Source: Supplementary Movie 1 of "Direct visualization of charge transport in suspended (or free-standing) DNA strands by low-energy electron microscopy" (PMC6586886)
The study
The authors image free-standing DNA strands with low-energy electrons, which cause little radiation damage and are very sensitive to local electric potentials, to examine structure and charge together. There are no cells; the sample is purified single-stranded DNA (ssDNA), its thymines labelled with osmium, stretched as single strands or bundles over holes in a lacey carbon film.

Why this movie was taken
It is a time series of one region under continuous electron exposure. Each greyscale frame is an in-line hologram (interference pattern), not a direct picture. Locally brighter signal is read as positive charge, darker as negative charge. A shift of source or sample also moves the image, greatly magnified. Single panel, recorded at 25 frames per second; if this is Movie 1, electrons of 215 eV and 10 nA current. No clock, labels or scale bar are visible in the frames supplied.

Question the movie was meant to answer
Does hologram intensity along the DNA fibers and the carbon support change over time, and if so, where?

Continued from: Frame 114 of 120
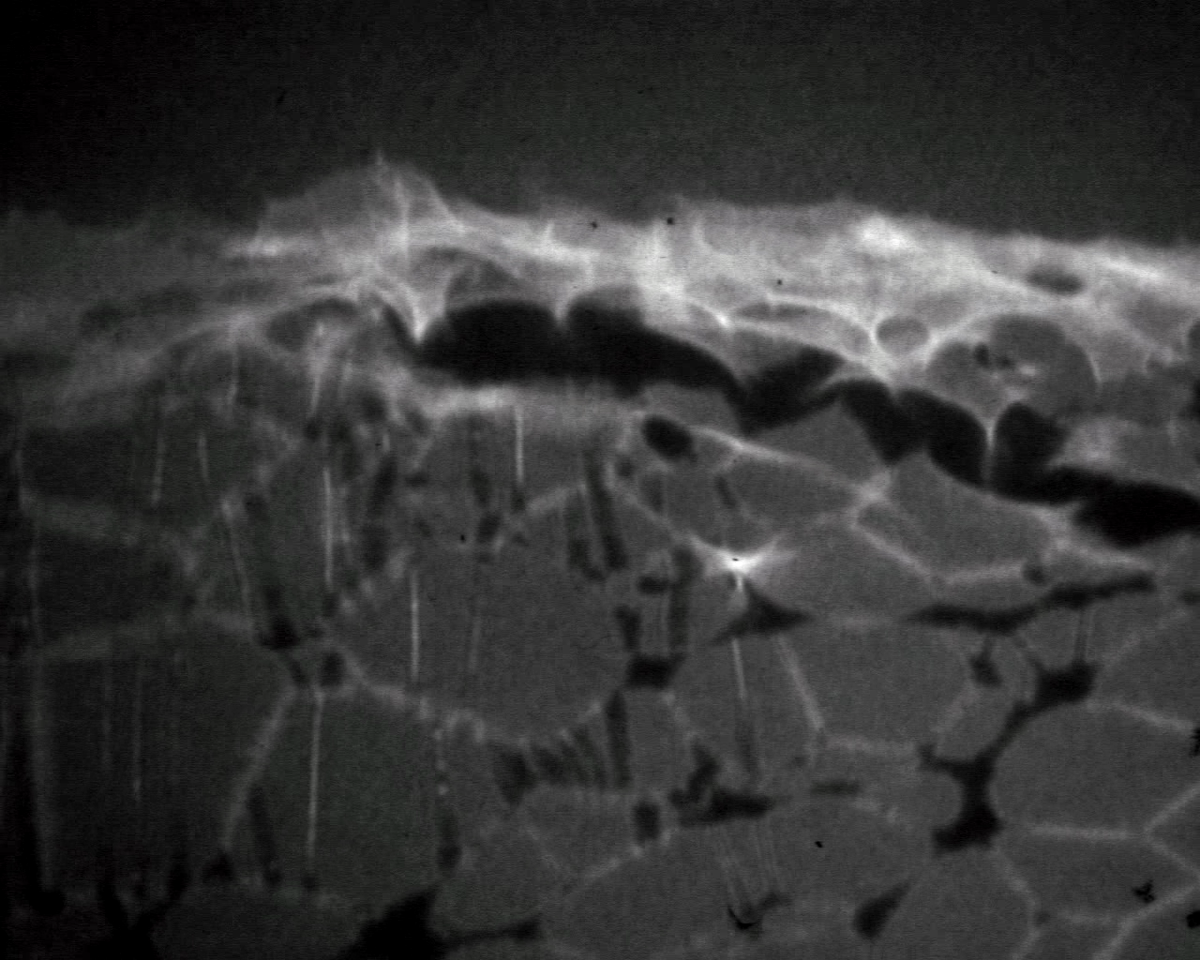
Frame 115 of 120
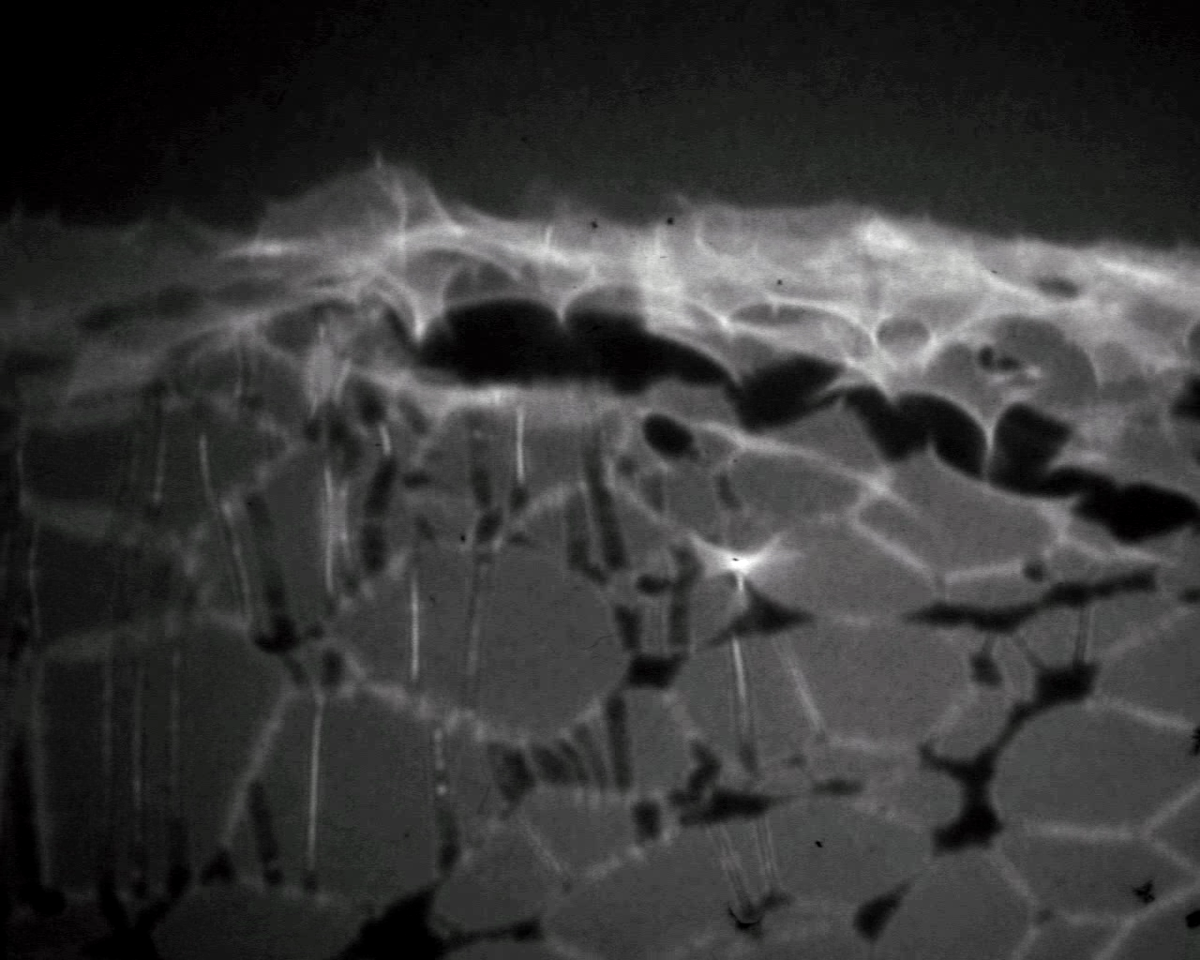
The upper DNA strand pair abruptly fills with haze again within one frame, about 0.04 s, as the electron beam on the film's interior brightens. The gap between its straight line and fainter partner becomes bright, and a short segment beside the pair lights up strongly. The holes near the centre and star junction brighten by about 20-25%, so more beam reaches this area; that could drive the pair to move or charge more, although one frame shows only that the two changes come together. The extra signal grows faster than the hole brightness, so illumination alone does not account for it.

The strands across the central hole and below and to its left stay narrow, so the response is again specific to the pair, which hangs close to the loose margin. The rib beside the dark gap partly re-forms but remains softer than before the disturbance, whereas the short dark bundles near the pair regain crisp edges. The interior keeps its position and the margin shifts only slightly, so nothing indicates a shift of the whole sample; local flexing of the support remains the likelier reason for the softening. The beads, pointed fold and strand anchors hold.

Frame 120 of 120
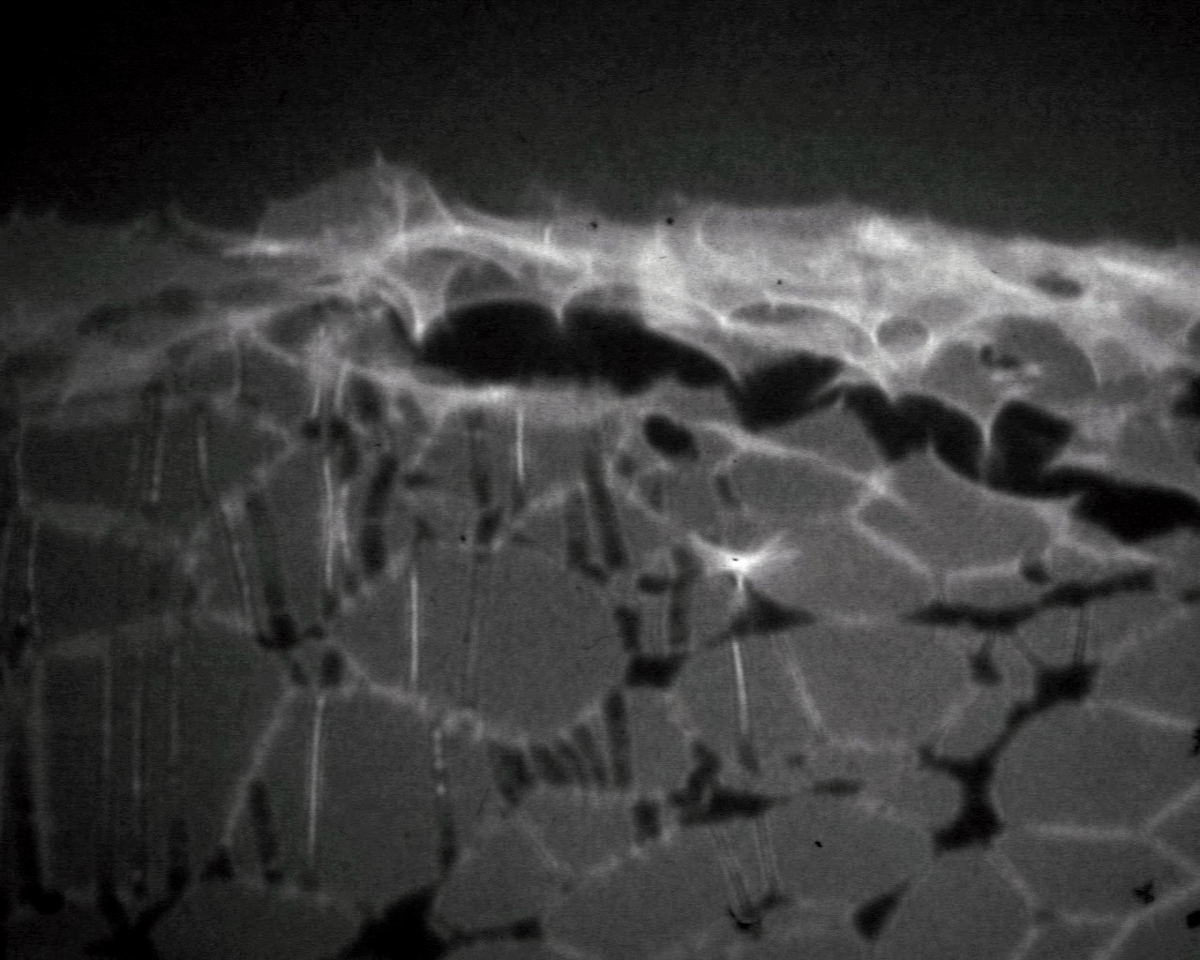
The upper DNA strand pair ends the movie active rather than settled. Over about 0.2 s its two lines draw together at mid-span and stay apart at their anchors, with bright haze between them that strengthens and then eases only partly. This is its strongest glow since the early beam dimming, and it comes as the interior illumination stays raised. Just inside the loose margin, the short fiber above the pair resolves from a haze into two separate lines. Loosely bundled strands swinging at mid-span could explain both, although changing charge could also pull them together or push them apart. A short bright segment next to the pair fades after a brief flare, as it has done on and off before, so this is not a lasting loss of positive charge.

The strands across the central hole and below and to its left stay narrow, with at most a faint flanking glow. The star junction, the beads, the dark bundles and the pointed fold keep their places. Across the roughly 4.8 s recorded, then, those two strands changed once and lastingly, the upper pair quieted and revived, and the margin flexed, while uneven illumination dimmed fibers and holes alike. Nothing shows progressive charging or clear strand breakage.

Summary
Dry single-stranded DNA, alone or in bundles, spans holes in lacey carbon. Its charge depends on retained ions, electrons gained or lost in the beam, and drainage through its anchors. For the first 1.7 s, three suspended strands had broad mid-span glows. Between frames 43 and 46, in two steps about 0.1 s apart, these glows collapsed as the open holes dimmed by about 45% at the centre and more on the left. The strands across the central hole and below and to its left became roughly three to four times narrower and stayed so to the end, apart from faint flanking glows. Most of their relative brightness was gathered into the line, which favours reduced motion over simple discharge.

The upper strands resolved into a pair that kept closing into haze and reopening. At about 4.5 s the outer margin and left side brightened and a rib near the pair softened; one frame later the interior brightened and the pair filled with haze again, and it was still bright and hazy at the end. The loose carbon margin flexed intermittently. No strand visibly broke, in line with earlier reports that DNA holograms survive over an hour of such electrons (PMC7412140).

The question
Partly. Intensity does change, most clearly along certain suspended strands, with one lasting step at about 1.7 s and a partial return in the upper pair at about 4.6 s. Strand ends, beads, dark bundles and inner ribs change less, while the carbon margin mainly changes shape. The star junction stays bright with a varying flare. Much of the brightness change is illumination: interior holes and fibers dim together while the outer margin brightens, as if the emitted beam redistributed. The movie locates the changes but does not establish whether charge, motion or the beam itself causes them, and it shows no clear progressive charging.

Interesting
1. Three strands quieted just as the beam on them fell, and the upper pair revived as it rose. The beam may drive their vibration by heating or charging, as reported for other nanowires (PMC13726101). The timing is clear, the cause a guess: the image also jumped slightly at the first step, later small brightness changes did not track the two narrowed strands' residual glow, and those two did not rewiden. Stepping the beam current up and down on the same strands, with faster recording, would test this.

2. One strand carries bright beads that stay in place, with contrast that holds or rises as the illumination falls. They could be folded DNA, salt, osmium-rich clusters or trapped charge. Their persistence is clear, their identity a guess. Reconstructing the holograms, mapping osmium by electron microscopy on the same strand and comparing unlabelled DNA would test this.

3. Some fibers appear bright across a hole but dark near an anchor, as at the beaded strand's lower end. Bundle thickness, residue or a reversal of potential could explain this. The contrast is fairly clear, but continuity of one fiber is uncertain. Varying electron energy and measuring thickness at the same sites could distinguish absorption from charge.

